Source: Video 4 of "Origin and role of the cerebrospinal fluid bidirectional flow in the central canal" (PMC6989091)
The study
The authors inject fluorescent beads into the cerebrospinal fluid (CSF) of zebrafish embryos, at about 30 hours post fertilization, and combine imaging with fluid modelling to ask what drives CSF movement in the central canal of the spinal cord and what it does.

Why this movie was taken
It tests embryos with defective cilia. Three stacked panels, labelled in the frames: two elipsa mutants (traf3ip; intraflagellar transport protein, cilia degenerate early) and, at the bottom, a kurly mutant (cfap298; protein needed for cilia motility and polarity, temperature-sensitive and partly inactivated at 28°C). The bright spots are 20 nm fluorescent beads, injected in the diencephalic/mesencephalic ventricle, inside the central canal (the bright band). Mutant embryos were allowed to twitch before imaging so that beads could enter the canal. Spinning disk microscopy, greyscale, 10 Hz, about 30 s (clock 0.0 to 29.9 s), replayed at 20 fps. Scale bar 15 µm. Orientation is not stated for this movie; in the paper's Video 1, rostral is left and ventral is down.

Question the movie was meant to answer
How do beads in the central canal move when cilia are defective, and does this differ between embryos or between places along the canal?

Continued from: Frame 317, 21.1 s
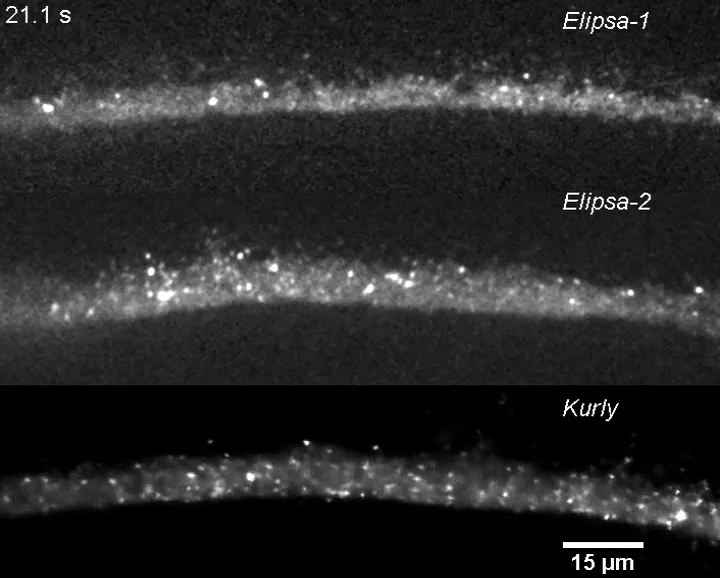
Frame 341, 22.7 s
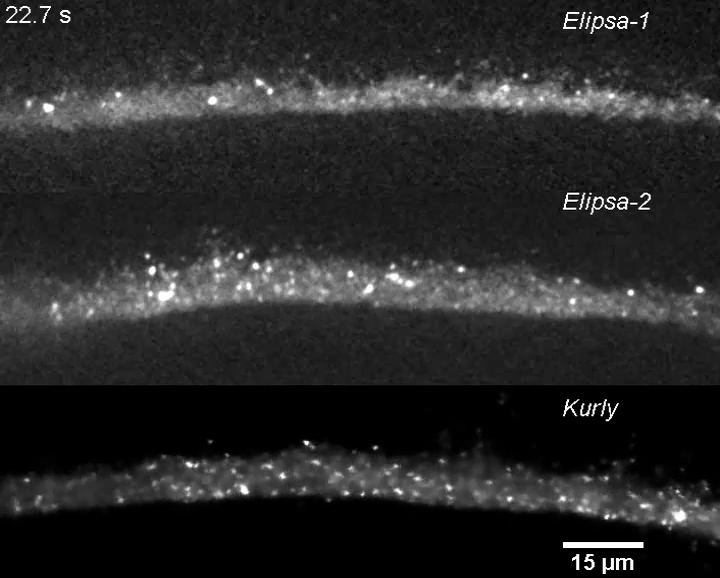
The *elipsa-2* canal now shows a persistent headward drift in its upper half (assuming Video 1 orientation). The upper-lumen bead advances another 3.5 µm at roughly 2 µm/s, making about 10 µm in 4.5 s, and three other beads at different places along the canal cover 2–4 µm the same way. No upper-lumen bead shifts more than 1 µm tailward. Shared direction over several separate beads is not expected from diffusion. A few surviving cilia could drive it, since other work finds cilia sparse by 24 h and poorly maintained at 30 h in this mutant [PMC6089837]. The ventral side shows no clear opposite lean in this interval.

In *kurly*, the dorsal stream continues, with 17 of 18 upper-lumen beads going headward. The cluster advances about 2 µm, sinks toward the presumably ventral wall, and there turns back almost 1 µm tailward, as expected on entering the lower stream. *Elipsa-1*'s upper bead returns about 1 µm tailward, and the bead nearest the head drifts 1–2 µm headward, without transport elsewhere.

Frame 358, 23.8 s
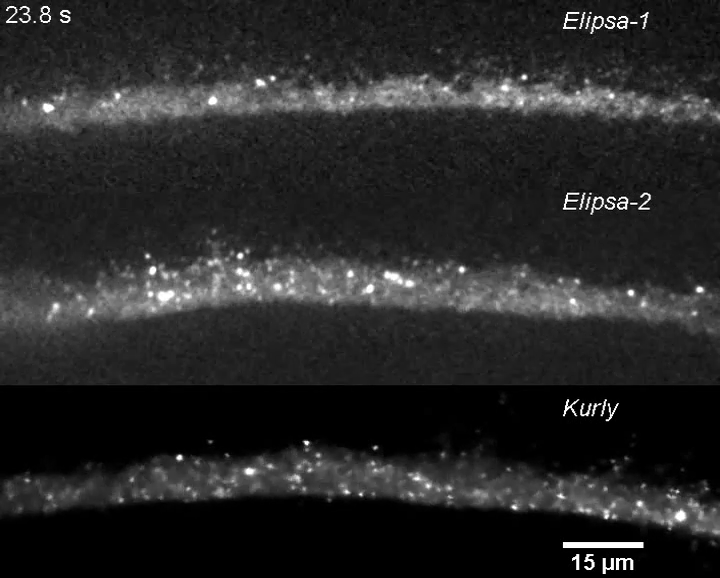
The *elipsa-2* dorsal drift continues in more than one bead. The upper-lumen bead moves another 3 µm headward (assuming Video 1 orientation), now sinking about 1 µm, and a fainter bead behind it covers about 4 µm and closes the gap. All five upper-lumen beads that shift more than 1 µm go headward. Further toward the tail, two beads close to the ventral wall each go about 2 µm tailward, so a weak opposed stream may exist there too. A close bead pair just below the moving beads stays put and is probably stuck.

In *kurly*, the cluster climbs about 2 µm off the presumably ventral wall within 0.2 s, then hovers in mid-lumen between the streams. Fourteen of 16 upper-lumen beads that shift more than 1 µm go headward, while another near the floor darts about 3 µm tailward in half a second, so the opposed pattern persists. Fixed wall spots exclude a twitch. *Elipsa-1*'s upper bead climbs about 2 µm toward the wall without axial transport.

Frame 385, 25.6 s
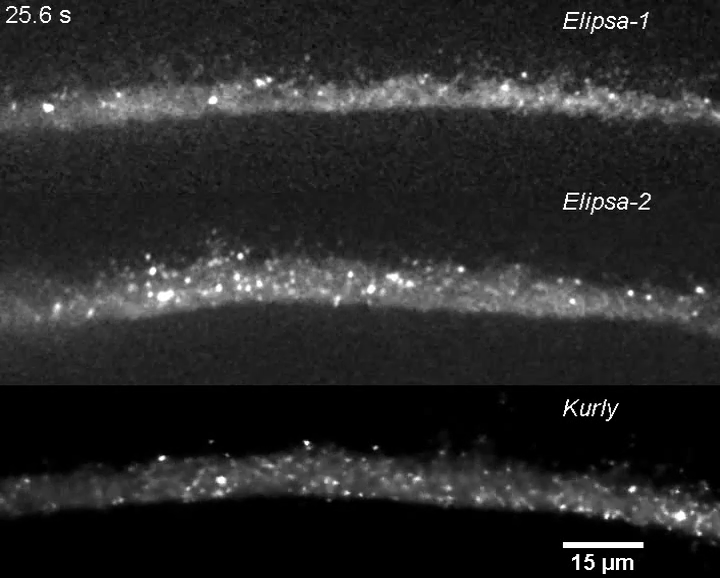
The *kurly* cluster is again carried by the dorsal stream. It leaves its mid-lumen hover and moves about 5 µm headward (assuming Video 1 orientation), surging around 24.1–24.4 s and slowing as it sinks 1.5–2 µm. The spot nearer the dorsal wall drifts about 3 µm the same way, and two beads further along cover about 5 µm each; 16 of 18 upper-lumen beads that shift more than 1 µm go headward. Near the ventral wall the lean is tailward, five beads against two. Wall spots stay fixed, so remaining cilia, not a twitch, probably move the fluid.

In *elipsa-2*, the leading bead goes almost 4 µm further headward, mostly by 25.0 s, then mainly sinks about 3 µm. Its follower stops by about 24.4 s, but four other upper-lumen beads keep going headward, and a bead that sinks to the floor further tailward goes 3 µm tailward. The drift is weak and uneven, yet it persists. *Elipsa-1*'s upper bead shifts only about 1 µm beside its fixed neighbour, while the bead nearest the head drifts 2 µm headward.

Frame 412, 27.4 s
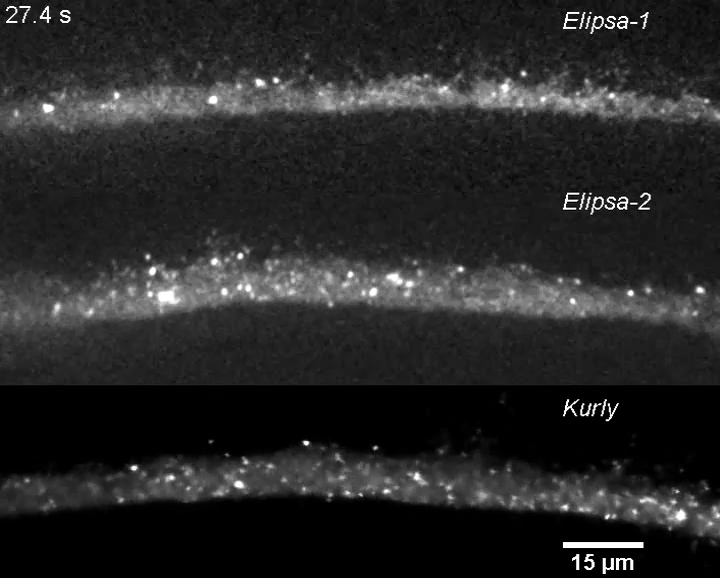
The *kurly* canal continues to show opposed streams. The bright cluster, now in the lower half of the lumen, holds until about 26.2 s near the height of reversal, then moves about 3 µm tailward (assuming Video 1 orientation), speeding up to nearly 4 µm/s as it sinks. Another bead in the lower half goes about 5 µm the same way. The dorsal spot travels about 5 µm headward, and 19 of 21 upper-lumen beads that shift more than 1 µm share its direction, one covering 8 µm. This resembles the wild-type pattern, with remaining cilia probably driving it. Fixed wall spots exclude a twitch.

In *elipsa-2*, the leading bead, probably the same one, runs about 5 µm headward low in the lumen by 27.2 s and appears to join the bright, probably stuck group near the ventral wall. Nine of ten upper-lumen beads go headward too. In the part of this canal nearer the head, flow therefore runs headward even low in the lumen, unlike the wild type, whereas further tailward a floor bead goes about 2 µm tailward. *Elipsa-1* shows shifts of about 1 µm.

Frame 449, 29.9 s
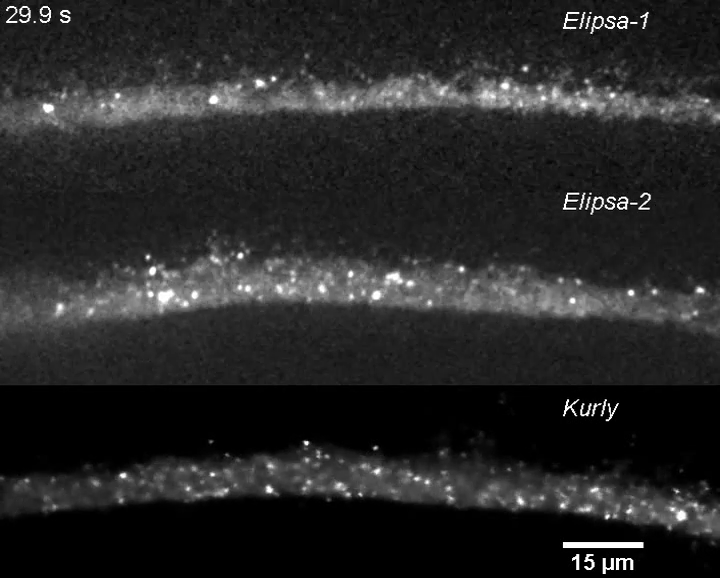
The *kurly* canal ends the recording still circulating: all 29 upper-lumen beads that shift more than 1 µm go headward (assuming Video 1 orientation), and near the ventral wall nine of 12 go tailward. The bright cluster is carried low in the lumen about 4.5 µm tailward by 28.2 s, slips back nearly 2 µm, regains it and stalls close to the floor. The dorsal spot eases about 2 µm headward. One particle's stops and reversals do not interrupt the streams, and cilia that are only partly disabled probably drive them.

In *elipsa-2*, a bead low in the lumen nearer the head runs about 5.5 µm headward, fastest around 28.5 s, and slows beside the bright ventral group. Further along the canal, movement near the ventral wall leans tailward, five beads against one, while upper-lumen drift is weak in this interval. *Elipsa-1* barely changes. Ciliary defects therefore leave very different transport in these embryos: opposed streams in *kurly*, weak and uneven flow in *elipsa-2*, and almost none in *elipsa-1*.

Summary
In wild-type embryos, other work shows that motile, caudally tilted ventral cilia drive CSF tailward, with a dorsal return; beads average 2–3 µm/s each way [PMC6143598]. This movie asks what remains when cilia are defective. All three canals are open and bead-filled from 0.0 s. Fixed wall spots never shift by more than about 0.1 µm, so no twitch occurs.

*Kurly* keeps opposed streams throughout. Its upper, presumably dorsal, lumen flows headward (assuming Video 1 orientation) at about 1–2.5 µm/s in every interval: of 91 upper-lumen runs of at least 3 µm, 90 go headward. The ventral 2 µm flow tailward on average, more slowly and less evenly, most clearly at 18.1–19.6 s. One bright cluster sampled both streams. It went headward when high (about 8 µm at 7.1–8.4 s), tailward when low (6 µm at 9.1–9.8 s, 10 µm at 14.8–15.9 s), and hovered near the height of reversal, roughly 3 µm above the floor.

*Elipsa-2* shows a weaker version: dorsal headward drift of 0.5–1 µm/s, with one bead covering 20 µm from 14.8 to 25.9 s, and a slight ventral tailward lean in part of the canal. *Elipsa-1* shows no common drift, except slow headward movement of single beads at the end nearest the head.

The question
Beads do differ between embryos. Measured the same way, *kurly* dorsal and ventral movement matches the paper's wild-type recording (Video 1) in direction and roughly in speed; *elipsa-2* reaches less than half of that dorsally, and *elipsa-1* is near zero. The opposed directions at two heights, sustained for 30 s in many separate beads, exclude diffusion as the explanation in *kurly* and make it unlikely in *elipsa-2*. Why the mutants retain flow is not shown, since cilia are not imaged. Incomplete inactivation of the temperature-sensitive *kurly* protein and a few surviving *elipsa* cilia are plausible; fewer *elipsa* cilia are present at 24 h and they are not maintained at 30 h [PMC6089837].

Movement also differs along the canal. The *kurly* dorsal stream is weakest in a stretch about two-thirds of the way along the field, and its ventral tailward movement is clearest in the middle and tailward parts. Nearer the head, ventral beads often go headward in *kurly* and mostly so in *elipsa-2*. One *kurly* and two *elipsa* embryos cannot establish genotype averages, and one focal plane cannot map the whole lumen.

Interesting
1. *Kurly* shows near-wild-type local streams, yet another study found that beads in the same mutant reached only rostral segments of the canal [PMC6143598]. Local circulation and long-range transport may be separable: short recirculating cells would stir CSF without carrying it far. My confidence is moderate; temperature and embryo-to-embryo variation could also explain it. In the paper's Video 5, beads trapped between two ablated regions also show opposed streams, so an isolated stretch can circulate. Imaging cilia and beads together, at permissive and restrictive temperatures, with bead-front measurements would test this.

2. The two *elipsa* embryos differ although they share a genotype. Variation in cilia still present, perhaps through maternal protein, could cause this. My confidence is moderate for the difference and low for its cause. Counting motile cilia in each embryo after bead imaging would help.

3. Ventral beads nearer the head in *elipsa-2* go headward, against the wild-type direction. Patches of misdirected or missing cilia, or a slow pressure-driven drift, could do this. My confidence in the cause is low; longer recordings at several axial positions and focal depths would help.

4. Persistent spots lie along and beyond the upper, presumably dorsal, border, whereas the opposite border is sharper. The wild-type recording shows the same on its labelled dorsal side, which supports reading up as dorsal here and argues against a mutant-specific cause. Beads may stick there, be taken up, or lodge in the smaller dorsal opening the paper describes for the canal. Membrane labelling with z-stacks would distinguish these.

